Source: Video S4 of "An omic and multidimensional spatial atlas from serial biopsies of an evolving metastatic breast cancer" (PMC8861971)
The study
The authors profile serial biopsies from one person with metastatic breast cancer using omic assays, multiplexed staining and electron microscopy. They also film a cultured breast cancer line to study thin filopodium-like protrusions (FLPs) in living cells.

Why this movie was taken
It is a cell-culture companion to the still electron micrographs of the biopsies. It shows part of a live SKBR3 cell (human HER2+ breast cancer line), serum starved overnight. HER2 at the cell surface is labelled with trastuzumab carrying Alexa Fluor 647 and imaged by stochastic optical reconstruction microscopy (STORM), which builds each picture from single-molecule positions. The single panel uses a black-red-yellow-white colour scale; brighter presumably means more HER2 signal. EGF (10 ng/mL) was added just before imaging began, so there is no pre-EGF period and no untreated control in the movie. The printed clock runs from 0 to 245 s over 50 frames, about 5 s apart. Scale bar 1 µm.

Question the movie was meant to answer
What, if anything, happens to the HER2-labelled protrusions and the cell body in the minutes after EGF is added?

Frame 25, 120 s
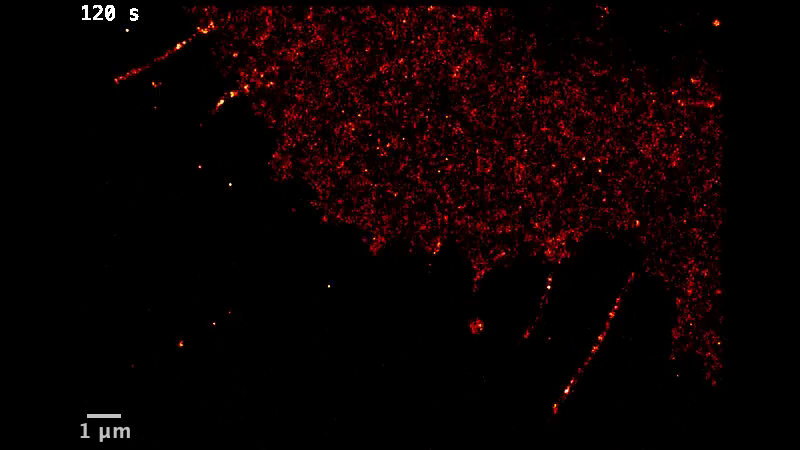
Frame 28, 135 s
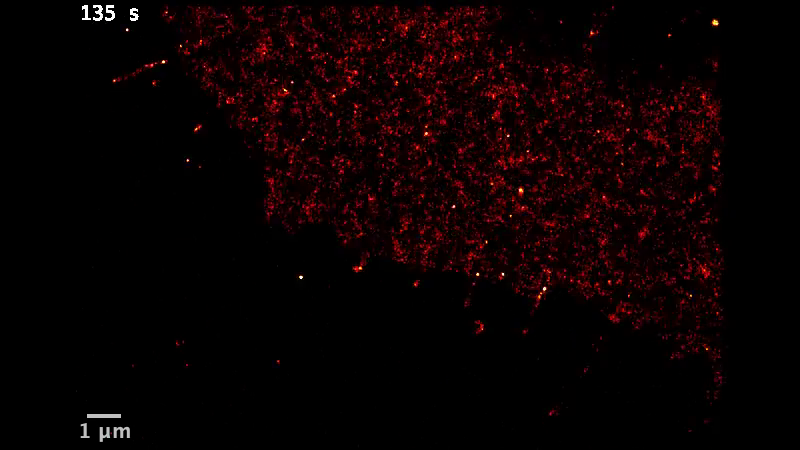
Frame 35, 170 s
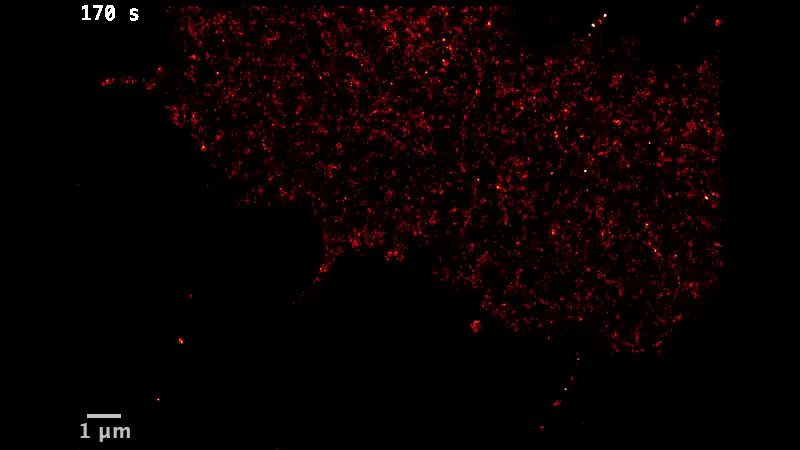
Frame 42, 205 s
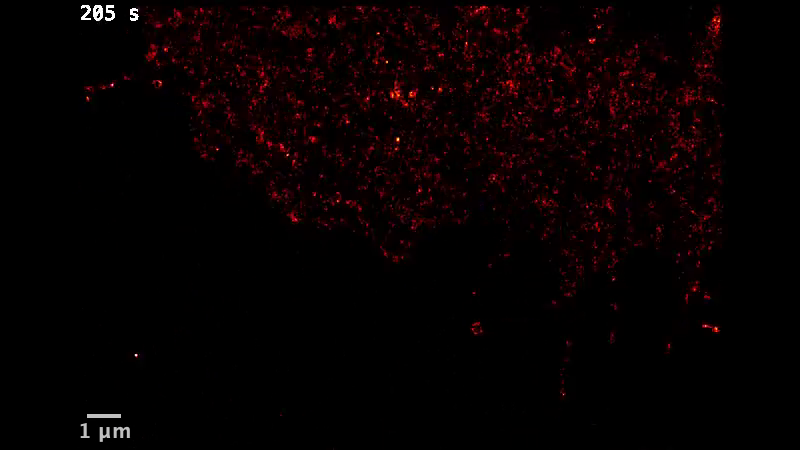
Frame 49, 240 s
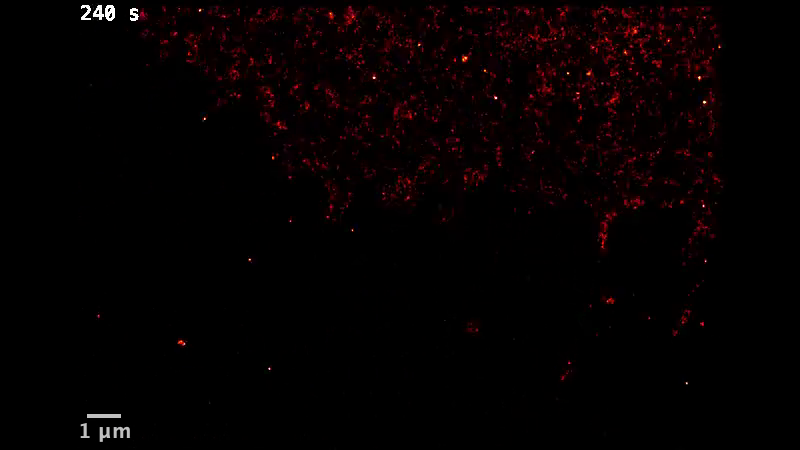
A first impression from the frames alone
A HER2-poor zone behind the sheet fills while the outer margin withdraws. Seen: at 110-150 s a dark zone lies behind the right part of the HER2-bearing sheet. Its boundary creeps rearward from about 150 s and the zone is largely filled by 220-245 s. Over this time the outer right margin withdraws by several micrometres, so the visible HER2 area on that side shifts inward instead of only shrinking. The notes follow only the outer edge. Inference: the sheet may slide rearward, ventral membrane may settle into the imaged plane behind it, or the focal plane or cell tilt may change. The last option would weaken the reading of the reversal as contraction.

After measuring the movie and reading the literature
Cell's footprint shifts back as margin withdraws
In one breast cancer cell, about three minutes after EGF, the HER2-bearing sheet pulled back its outer edge by about 4 µm while the dark strip behind it filled in, so the visible footprint shifted back by about 2 µm; why the strip filled is not known.

First, what cannot be tested. There is one cell, no untreated control, no height measurement and an upper edge cut off by the field. So neither EGF as cause nor the mechanism can be settled here.

What is seen is clear. After the cell spreads over its filopodium-like protrusions, which the paper describes, the outer margin at the right withdraws about 4 µm. Behind the sheet a dark strip, present since the first frame, fills. Its boundary is nearly still at 110-150 s, starts a lasting rearward move at 165-185 s and is at the top of the field by 235 s, in 3 of 3 bands at 9 of 9 settings. The visible area's centre moves back 1.8-2.4 µm in 9 of 9 settings. The reader's central point, that the footprint shifts and does not only shrink, is confirmed for this event.

Ordinary artefacts do not explain it: debris on the glass stays in place with the same size, and the strip brightens while the rest of the sheet dims.

Three stronger claims failed when checked. The front does not reliably reverse before the rear: the median lag ranges from -2.5 to +15 s across settings. The share of lost area that is regained ranges from 46 to 115% with the mask. And the dark strip cannot be shown to be covered by cell: signal there is more frequent than on clean glass, 27 of 48 against 7 of 80 band-frames, but it is patchy.

The mechanism therefore stays open. My best guess, at 45%, is that membrane beneath the body settles toward the glass while the margin retracts. Rigid sliding is less favoured because the front moves faster than the rear. A pattern-flow test found no rearward flow; its control detects a pattern that persists by 5% or more, but HER2 may diffuse too fast to leave one. Local tilt is a serious rival, so the reader's caution about reading the reversal as contraction stands in part.

Figure S6B shows this field at 0 and 90 s only, and no passage found in the article or supplements mentions the reversal or the filling. The other three movies are electron microscopy. The nearest opened work, on EGF-treated gastric cancer cells, already reports rapid protrusion and retraction. What is left is a modest new detail: both boundaries of a HER2-imaged sheet moving rearward together, once. Interference reflection imaging with HER2 in several treated and untreated cells would decide it.

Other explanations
1. Rearward sliding of the sheet (about 25%). For: both boundaries move the same way at near the same time. Against: front 41-63 against rear 15-35 nm/s, so not rigid sliding. The strict pattern-flow test found peak 0.028 against a null 95% level of 0.050. The control now run in that same test recovers a 6 px shift, above the null, when 5% or more of the pattern persists between frames, but not at 3%. HER2 diffusion over 5 s could remove the pattern, so sliding is not excluded.

2. Local tilt or rolling of the cell (about 20%): front lifts, rear settles. For: near-simultaneous edges and a front density 2-3 times below the rear late on. Against: the front recedes as a travelling margin and leaves FLP-like strands. No height test.

3. Global focus change (about 4%): debris size unchanged, but small axial shifts would be missed.

4. Display scaling, bleaching or compression (about 3%): strip rises while reference falls, at all thresholds.

5. A second cell entering from above (about 2%): no gap was seen, but the upper field is cut off.

6. Stage drift (about 1%): debris excludes this size.

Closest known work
Nearest opened: PMC3459943 (passages). MKN1 gastric cancer cells ruffle within 1-2 min of EGF with rapidly alternating protrusion and retraction, then polarise and contract. Same: EGF, minutes, edge reversal. Left as new: only the joint rearward movement of the inner and outer boundary of a HER2-imaged sheet, in one cell.
PMC4167701 (opened, a check, passages): lamellipodia overrun filopodia and cycle, protruding 38 s, retracting 28 s, about 1.2-1.3 µm. Same: advance over filopodia then retraction. Differs: fibroblasts, smaller cycles, no inner boundary reported in the passages read.
PMC3414788 (opened, a check, passages): TIRF of EGF-treated MTLn3 cells; protrusion behaviour did not differ with EGF dose, which warns against crediting EGF here.
Not opened: PMC4370635, PMC3206032, PMC4361759, PMC5636814.

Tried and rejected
Front-first sequence: withdrawn after paired-column timing; a first attempt at that timing was faulty because the search began before the front peaked. Fixed two-thirds area compensation: withdrawn, mask-dependent. Dark strip proven covered by cell: withdrawn, signal patchy. Rearward flow: suggestive in a check, failed the strict test, which has a working control. Fresh-membrane density argument: rejected. First debris coordinates wrong, redone. First edge tracker confused by protrusions. Dark zone against background before frame 11 not used, background higher then. HER2 live super-resolution searches found no matching result in titles and openings.

